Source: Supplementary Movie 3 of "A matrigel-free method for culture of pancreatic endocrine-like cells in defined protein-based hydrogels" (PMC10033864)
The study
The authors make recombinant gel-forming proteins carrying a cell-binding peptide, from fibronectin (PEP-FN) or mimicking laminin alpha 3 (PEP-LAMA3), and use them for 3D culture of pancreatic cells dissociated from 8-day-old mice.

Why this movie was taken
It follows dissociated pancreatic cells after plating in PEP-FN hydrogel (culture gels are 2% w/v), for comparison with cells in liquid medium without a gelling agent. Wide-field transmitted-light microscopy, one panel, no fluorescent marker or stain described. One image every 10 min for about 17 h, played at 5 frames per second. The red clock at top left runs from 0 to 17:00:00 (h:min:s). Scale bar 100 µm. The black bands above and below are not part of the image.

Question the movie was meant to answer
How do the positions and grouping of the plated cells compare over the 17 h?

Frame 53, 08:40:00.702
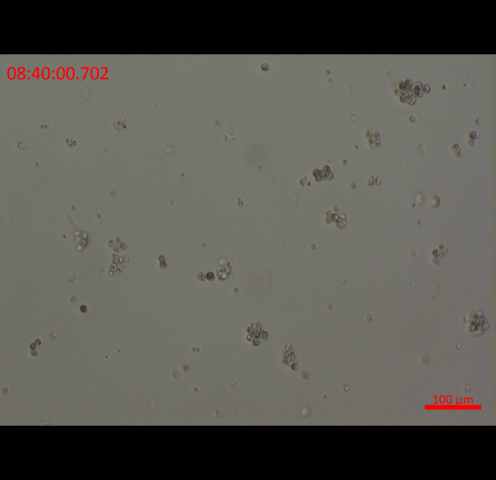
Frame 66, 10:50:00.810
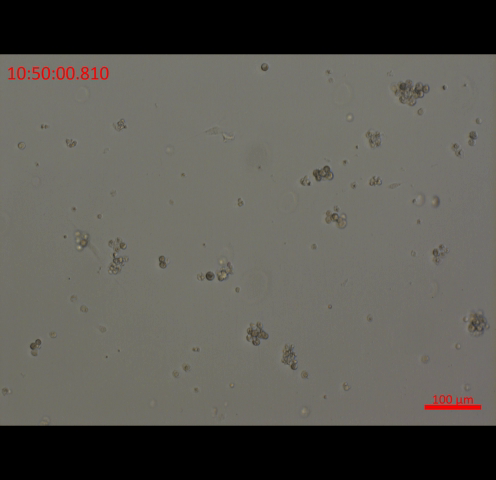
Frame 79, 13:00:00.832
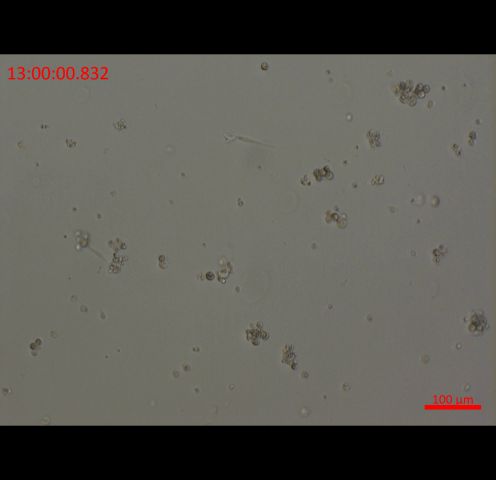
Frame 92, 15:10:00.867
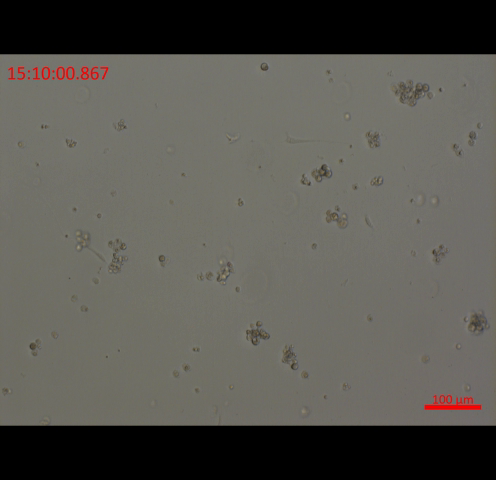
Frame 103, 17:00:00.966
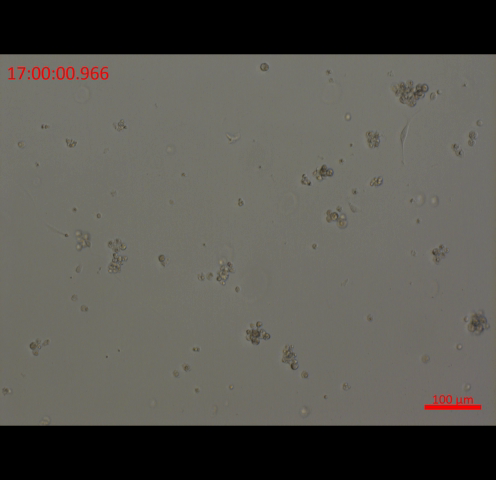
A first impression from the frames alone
Mobile cells arrive at rounded cells around the time those cells lose contrast, possibly three times. Seen: the same roaming cell touches an already fading round cell at about 08:00-08:40, which then loses most of its contrast. It reaches a second, isolated dark cell at about 10:00, and that cell becomes a pale ring and then a remnant by 10:40. Later a member of a dark trio pales at 14:30-15:10, and at 15:50 a small cell sends a process to the trio and joins it by 16:40. Established: phagocytes can follow signals released by dying cells. Inference: a resident macrophage may be finding failing cells, or contact may speed their lysis. In the second visit, paling begins just before or as the visitor arrives, which favours attraction over attack. Whether the late joiner is the same roamer is not established. Most cells fade with no visitor, so chance contact remains a serious alternative.

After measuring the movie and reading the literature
Wandering cell touches two cells as they fade
In a gel said to stop cell movement, one wandering cell touched two neighbouring round cells while each was fading, but both had begun to fade before it touched them, untouched cells fade in the same way, and chance has not been ruled out.

What is untested comes first. The movie has no death dye, no phagocyte marker and only one informative track, and this roamer never meets a cell that stays dark. So whether it is drawn to failing cells cannot be decided here.

What is seen is solid. Drift is at most 0.3 px. A pale cell, nearly still for hours, becomes mobile at about frame 43 and travels at about 1.3 µm/min. It touches cell A at frames 48-51 while A fades, circles toward the clusters, turns, and runs almost straight to cell B, touching it at 60-62. B, dark for over nine hours, becomes a ring at 63-64 and a remnant at 65. The roamer leaves, with no visible engulfment. Of 11 dark cells measured whose half-fade falls after frame 43, it touches two.

The third reported visit is by another cell, still until frame 95. It moves 3-4 frames after a trio cell fades, while the roamer is far away.

Contact probably does not start the fading. In both cells, onset precedes visible contact in 18 of 18 measuring settings: 42-45 against 48 for A, 56-59 against 60 for B. B's loss takes four frames; six uncontacted cells in two movies take two to four. A fades slowly, over 14 frames. An unvisited cell in movie 2 shows B's sequence of dark, ring and remnant.

Attraction remains open. For it are the straight run to B and a time-shift test of p=0.016 when nearness within 20 px is counted. Against it, actual contact gives p=0.05-0.08, and rotated tracks meet both cells on time in 5-16% of trials, or 29% at 20 px. A shuffled walk meets B on time in 8.4%. The tests were devised after seeing the events. A and B lie about 15 px apart near the roamer's starting place, and it stays 61 px or more from a trio cell that fades. Local wandering is the simplest account.

Patrolling microglia at similar speed are known to be recruited to dying cells in zebrafish, and pancreas macrophages take up dead cells. The source paper reports neither roaming nor fading in the passages read, and says the gels prevented aggregation or movement. A few cells here do move, which does not undermine the no-reaggregation conclusion. Many tracks with a death dye and a phagocyte marker would settle the matter.

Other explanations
1. Attraction to failing cells (about 32%). For: straight run to B; mobilisation at about frame 43, near A's onset (42-45); p=0.016 at 20 px; a second still cell moves 3-4 frames after a trio cell fades. Against: p of 0.05-0.08 for contact, rotation 5-16%; roamer ignores the trio's middle cell, staying 61 px or more away while it fades; no engulfment; 9 of 11 late faders not contacted by it.

2. Contact speeds lysis (about 8%). For: B's steepest step (62->63) follows contact at 60; the trio's middle cell fades further as the joiner arrives. Against: onset before contact in 18 of 18 settings; 6 of 6 uncontacted collapses timed are as fast or faster. A thin process unseen at this resolution cannot be excluded.

3. Focus, shadow or drift artefact (under 2%): neighbours stay sharp and the loss is permanent.

4. Stromal cell versus macrophage: not testable without a marker; motion and shape fit either.

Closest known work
Nearest: PMC4553390 (opened, passages): zebrafish microglia patrol at 1.5 µm/min, and a single cell migrates to an ablated neuron and engulfs it. Same: speed, one visitor, approach to a failing cell. Differs: labelled cells, induced death, engulfment shown.

PMC8185276 (opened, passages): mouse pancreas macrophages take up dead cells in vitro and in vivo. Same organ and a plausible cell type; my search found no passage on motility or time-lapse.

PMC3431127 (opened, passages): neonatal mouse pancreas explants shed spindle and round cells and yield a CD11b+ CD45+ population; no visits to dying cells in the passages read.

PMC9456247 and PMC10820749 (not opened; abstracts): find-me signals; glial contact before clearance.

Left as new: only the setting (neonatal pancreas cells in a synthetic RGD gel) and brief contact without visible engulfment, in one roamer and two cells.

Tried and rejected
Wrong coordinates for A and B, redone in a check. Same roamer as the late joiner: rejected by tracking. Contact as a necessary trigger: rejected by uncontacted collapses. Second roamer (upper right) near a cluster cell that fades around frames 79-81: no contact then; it reaches the cluster at about 99-101. Its other contacts are mostly with already pale cells. The tracker for its birth neighbour failed. N3's duration (45 frames) does not fit the fast pattern; I attribute it to a low late background and left it out of the 6 timed cells. A itself is slow (14 frames), so it is not an abrupt collapse. Widening the contact radius to 20 px makes timing stronger (p=0.016) but rotation weaker (29%).

